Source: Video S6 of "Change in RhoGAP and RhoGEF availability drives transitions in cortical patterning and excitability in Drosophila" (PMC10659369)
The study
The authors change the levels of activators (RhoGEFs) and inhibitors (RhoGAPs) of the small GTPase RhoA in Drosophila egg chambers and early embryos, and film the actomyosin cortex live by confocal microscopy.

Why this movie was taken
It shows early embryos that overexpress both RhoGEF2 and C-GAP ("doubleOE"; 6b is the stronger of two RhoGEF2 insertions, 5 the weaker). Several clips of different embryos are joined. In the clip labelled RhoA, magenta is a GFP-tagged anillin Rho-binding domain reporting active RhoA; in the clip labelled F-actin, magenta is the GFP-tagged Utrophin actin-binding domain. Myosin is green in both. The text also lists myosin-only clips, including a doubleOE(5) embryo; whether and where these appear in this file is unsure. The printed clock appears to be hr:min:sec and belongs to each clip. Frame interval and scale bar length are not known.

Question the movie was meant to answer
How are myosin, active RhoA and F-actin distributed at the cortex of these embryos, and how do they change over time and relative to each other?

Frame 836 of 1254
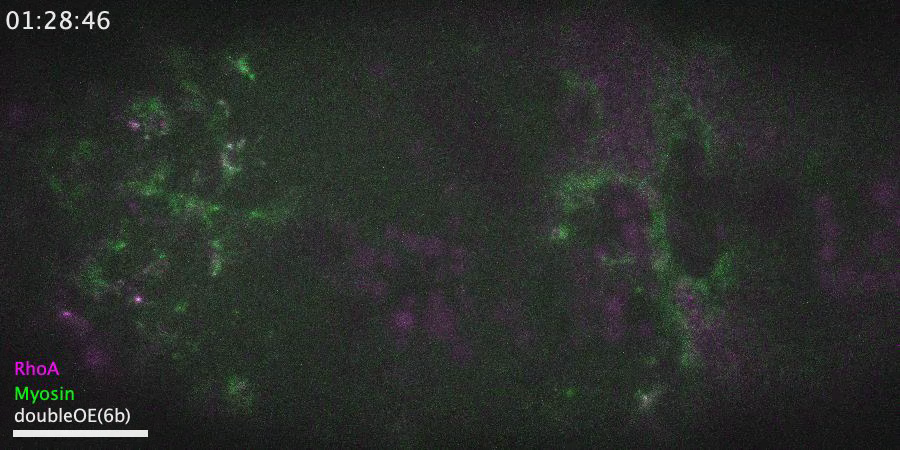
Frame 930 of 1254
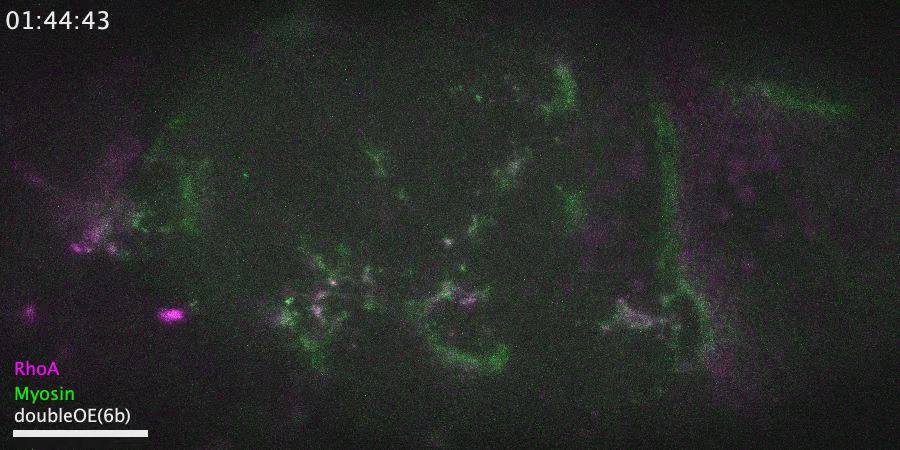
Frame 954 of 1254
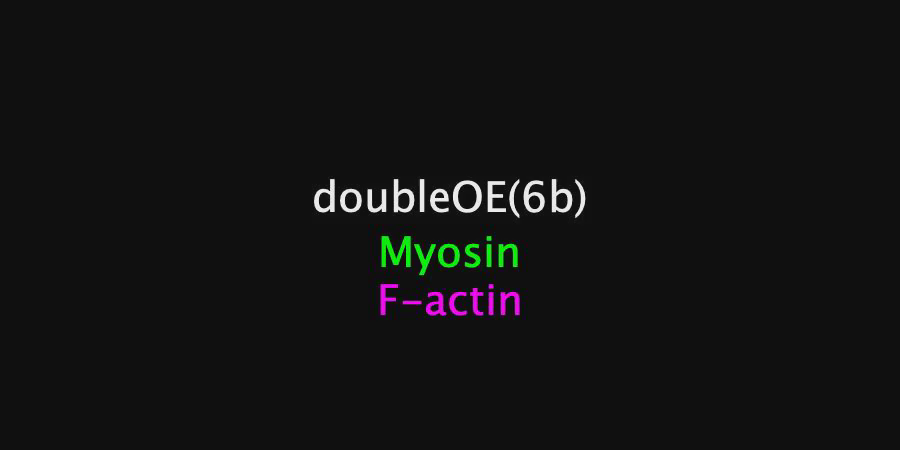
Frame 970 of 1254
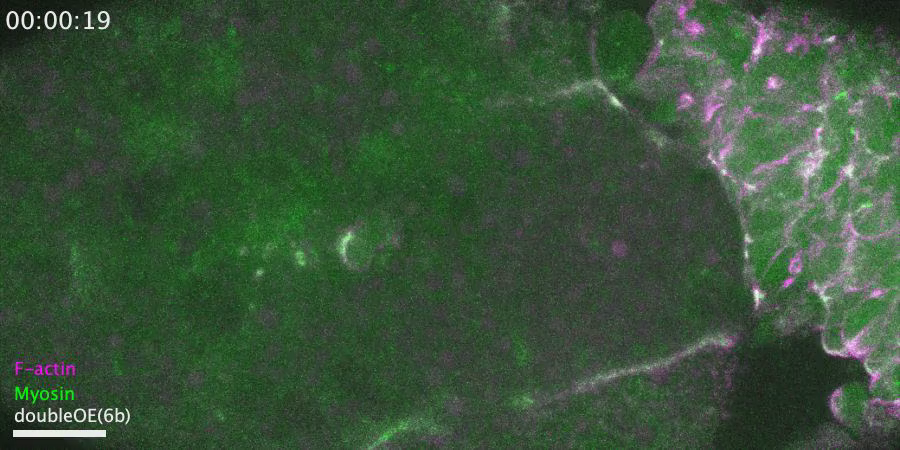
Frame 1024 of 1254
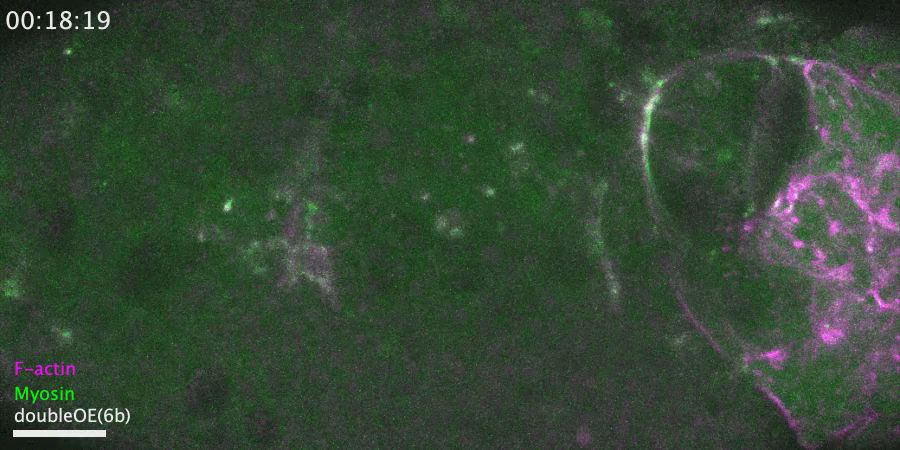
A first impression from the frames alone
Active RhoA forms a diffuse fringe ahead of each moving myosin band, and the cortex behind clears. Seen: at 1:28:46, 1:44:43 and 1:48:12 diffuse RhoA reporter lies on the side the myosin band is advancing toward. My notes record bands passing one place about every four minutes while yolk-like bodies only sway. Inference: this is a self-propagating RhoA wave with delayed myosin recruitment and a refractory zone behind, not bulk flow. In the other embryo F-actin and myosin peak together in fronts, so both may respond to RhoA with similar delays. The fringe makes the RhoA-to-myosin delay measurable in space.

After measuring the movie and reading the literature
Active RhoA runs just ahead of myosin waves
In one fly embryo whose cells failed to form, the signal for active RhoA travelled slightly ahead of most moving myosin bands, a result that the source paper itself measures and plots.

Two things could not be tested: whether the cortex behind a band is refractory, and whether the two colours were scanned at different moments, since the Methods do not give the scan order. All RhoA counts come from one embryo.

When embryos that overexpress RhoGEF2 and C-GAP fail to cellularize, myosin bands cross the open cortex. The first reader saw active RhoA as a fringe on the advancing side. That is correct for most bands. RhoA was ahead in 117 of 148 front segments, level in 10 and behind in 21; counted as bands within a frame, it was ahead in 70 of 83. The median lead was 4 pixels, 0.6 um, and at 0.29 um/s this is a little over 2 s.

The refuting tests were run. The lead follows the direction of travel, although it is weak leftward: 13 of 21, median 1 pixel. It persists in yolk-poor cortex in all four directions, but is larger where yolk is dense. Scrambled profiles give no lead, and 907 two-colour puncta show the channels aligned within 0.1 pixel on average. The F-actin clip, with the same fluorophores, has a mean shift of only 0.23 pixel, which argues against a scanning delay if the scan scheme was the same.

Some results go against a simple reading. In the earlier, more intact part of the clip the lead is nearly absent: 47% of 720 segments ahead, 28% behind. My small F-actin lead is opposite in sign to the paper's. Yolk drifts rather than only swaying, and bands return about every four minutes at only some places.

Behind a band RhoA is back at baseline, and in one inspected collision the bands vanish after enclosing a RhoA-rich pocket. Self-propagation is the best inference; cortical flow was not measured. Refractoriness is not shown.

None of this is new. The paper reports RhoA leading myosin by 3.6 +/- 1.0 s at 0.35 +/- 0.06 um/s and describes annihilation and spirals as excitability. Figure 5D shows the fringe, Figure 5G and Supplemental Figure S5A-C plot the delay, the Methods contain the proposed measurement, and this movie's caption says that RhoA wavefronts lead myosin wavefronts. A possible extra, a long RhoA foot, mostly vanished on realignment. In frog oocytes myosin also trails Rho, by about 57 s. The finding is real and already published in its source.

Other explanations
1. Channel misregistration (about 1%): tested; 907 two-colour puncta are offset under 0.1 px on average. The fitted lab-frame term on the fronts was 0.43, -1.86 px, and would not follow direction of travel.
2. Yolk glow as sole cause (about 3%): tested; the lead stays in the yolk-poor half in every direction. Against me: the lead is larger in the yolk-rich half (mean 6.25 vs 2.99 px), so yolk may inflate it.
3. GFP scanned later than mCherry (about 7%): cannot be tested directly and gives a forward lead in every direction; Methods do not state the scan order. The F-actin clip, same GFP/mCherry pair, has a mean shift of only 0.23 px, which counts against it if both used the same scheme.
4. Bulk flow carrying the bands (about 7%): yolk is slower, but it drifts, and surface flow was not measured.
5. Detector bias or chance (about 1%): the direction-scrambled surrogate gives 75 ahead, 68 behind.
6. A separate long RhoA foot with an abrupt rear: came out against. Half-widths 2.88 um ahead and 0.91 behind when aligned on myosin become 1.52 and 1.21 um when aligned on RhoA.

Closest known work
Nearest: PMC10659369 (source, opened): same embryos, reporter, method, order and excitable reading; nothing is left as new. Its delay, 3.6 s, is longer than my 2.1-2.4 s; it uses peak lag on selected waves, I use whole-profile correlation on automatically found fronts. PMC9206115 (opened, passages): in Xenopus oocytes myosin-2 trails the Rho peak by about 57 s; same order, other organism, longer delay. PMC5636809 (opened, passages): starfish RhoA/Rok/myosin contraction band, guided by a cdk1 gradient. PMC11378911 (not opened, abstract opening): excitable Rho with delayed myosin-2 in migrating cells. PMC5354522 (not opened, abstract opening): RhoA pacemaker and myosin foci in C. elegans.

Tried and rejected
First tracker run failed on a function argument. Subtracting neighbouring frames gave a false RhoA dip behind the band; with a 17-frame running median it is baseline, so no below-baseline zone is claimed. Long-foot waveform rejected on realignment. Same tracker on the early clip: mean +0.68 px, median 0, 47% of 720 ahead, 28% behind; downward mean -0.05. This does not support the lead there; crowded, cell-bound fronts and looser step limits may be why, untested. The Video S5 sheet has no RhoA channel.

